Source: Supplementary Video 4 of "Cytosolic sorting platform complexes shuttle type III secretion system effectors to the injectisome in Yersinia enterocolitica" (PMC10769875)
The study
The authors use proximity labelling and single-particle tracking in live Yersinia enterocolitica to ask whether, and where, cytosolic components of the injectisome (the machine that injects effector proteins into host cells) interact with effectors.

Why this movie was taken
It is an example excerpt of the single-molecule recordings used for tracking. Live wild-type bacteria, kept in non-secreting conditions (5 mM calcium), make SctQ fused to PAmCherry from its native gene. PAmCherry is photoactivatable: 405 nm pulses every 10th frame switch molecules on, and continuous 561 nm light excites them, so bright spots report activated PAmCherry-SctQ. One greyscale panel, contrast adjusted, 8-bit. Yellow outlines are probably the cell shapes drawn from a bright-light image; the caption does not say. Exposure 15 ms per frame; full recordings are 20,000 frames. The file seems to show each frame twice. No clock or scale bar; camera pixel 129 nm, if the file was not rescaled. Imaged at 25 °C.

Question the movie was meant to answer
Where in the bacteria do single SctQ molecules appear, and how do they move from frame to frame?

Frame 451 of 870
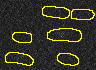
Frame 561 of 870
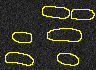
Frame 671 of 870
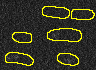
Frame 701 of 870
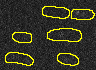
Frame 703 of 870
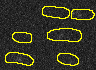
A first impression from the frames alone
Held and roaming SctQ visible at once in one non-secreting cell. Seen: a compact spot kept its place (about 30-40 nm between exposures) for about 0.43 s and later, at another site, for about 0.5 s. During frames 397-405 and 783-787 a second signal shifted within the same cell. Because both signals share the same exposures, stage drift, focus and cell movement cannot explain the difference in motion. Established: SctQ has docked and cytosolic pools that exchange. Inference: the held copies are probably docked at injectisomes and the moving ones are free or in small complexes, both present while export is held back.

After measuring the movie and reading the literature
Parked and roaming injection-machine proteins in one bacterium
In one bacterium that is not exporting, the injection-machine protein SctQ twice appeared as a spot that stayed near the cell edge for about half a second, and in a minority of those exposures a second spot moved elsewhere in the cell, which is the two-population behaviour the source paper already reports.

Two tests that would prove docking, a ring marker and a ring-less strain, cannot be run on this movie. What follows is one cell with two held events; docking rests on the authors' controls.

Injectisomes export proteins through a membrane-bound machine whose cytosolic parts, SctQ among them, exchange with a free pool. The first reader saw SctQ spots staying put in one curved non-secreting cell while another spot moved.

The pixels bear this out. A spot on the long side is above background in 29 of 29 exposures (349-405, 0.435 s) and another at the blunt-pole shoulder in 34 of 36 (783-853, 0.54 s). Median steps are 58 and 38 nm, the first larger than the reader said. During 779-787 a second signal shifts 129, 288, 516 and 1168 nm per exposure; the last may join two molecules. Injected fixed spots give false steps of about 80-120 nm on average, so this motion is real. The fainter 395-405 signal is real by count (4 of 6 exposures above a score background reaches in 0.08%), but its steps are near the noise limit.

Overlap is thin. A second spot is bright enough in 3 of 28 and 7 of 34 held exposures, leaving five same-exposure steps. The second spot moved farther in four; one went the other way. Cell 1 shows the same tendency, seven of eleven, with three against. Drift or cell motion cannot explain such differences. Held runs occur in 4 of 6 cells.

Position near the outline proves little in so narrow a cell: half its pixels are as close as site A. The paper supplies the missing test in other cells: a median of four foci in 82 non-secreting cells and none in 74 lacking SctD, with immobile tracks at the membrane. Yet a few cytosolic foci exist and delta-sctL cells keep some immobile foci, so these two spots are probably, not certainly, docked. Whether the mover is free or in a complex is untested.

Novelty is settled by the paper: it states both subsets, plots them in a single non-secreting cell in Fig. 2b and gives 15% immobile, 85% diffusive. The two states were reported in 2015, with exchange half-time about 134 s in non-secreting cells. Half-second holds say nothing about residence, since bleaching and blinking probably end them first (inference).

The shoulder spot's onset could be a capture, but earlier signal at the site and a leftover spot speak against it.

Verdict: correct observation, reasonable interpretation, already the paper's own result.

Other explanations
1. Noise: excluded for both held sites and the 779-785 mover; about 10% for the 395-405 signal, whose steps are near the noise limit.
2. Drift, focus or whole-cell motion: cannot make one spot move and the other not in shared exposures; rests on 5 step pairs, 4 in favour.
3. Aggregate or other membrane patch: about 12%. Foci nearly vanish without SctD in the paper, but a few cytosolic foci remain; this movie cannot decide.
4. More than one activated molecule at a held site: plausible (about 40%); site B score rises to 22-25 at 813-817, and the paper detects a median of 2 trajectories per non-secreting focus over full recordings (Suppl. Fig. 7). Compatible with docking.
5. The mover is two or more molecules: likely for the 1168 nm step, as two mobile spots are present at 779.

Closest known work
Nearest: PMC10769875 (source, opened): same protein, condition and conclusion over many cells. Left as new: only this cell's timing; no new biology.
PMC4295842 (opened, passages): PAmCherry-YscQ stationary at membrane foci and motile elsewhere, about 15 ms exposures, PALM in secreting conditions; FRAP half-time 68 s secreting, 134 s non-secreting.
PMC9769973 (opened, passages): 3D tracking of eYFP-SctQ, stationary plus mobile states, actively secreting cells.
PMC7954860 (opened, passages): static and mobile PAmCherry-SctD; cytosolic components leave at low pH. Different tracked protein.
PMC5490264 (not opened, search abstract only): complexes at the injectisome and in the cytosol.

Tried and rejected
Folding intensity at a 10-exposure period for the 405 nm phase: no clear phase. Capture at 777-783: ambiguous. Release of site A at 407: only weak flickers (5-6) at the same place up to 429, so bleaching or blinking fits better. A strict outline mask cut the cell from 220 to 162 pixels and was dropped after noise beside the outline proved normal. Cell 3's 573-605 run was rejected as a repeat because the 'held' and 'second' peaks moved together. Automatic linking also joined separate molecules in mobile tracks, so its mobile step averages (about 200-550 nm) were not used as diffusion measurements.

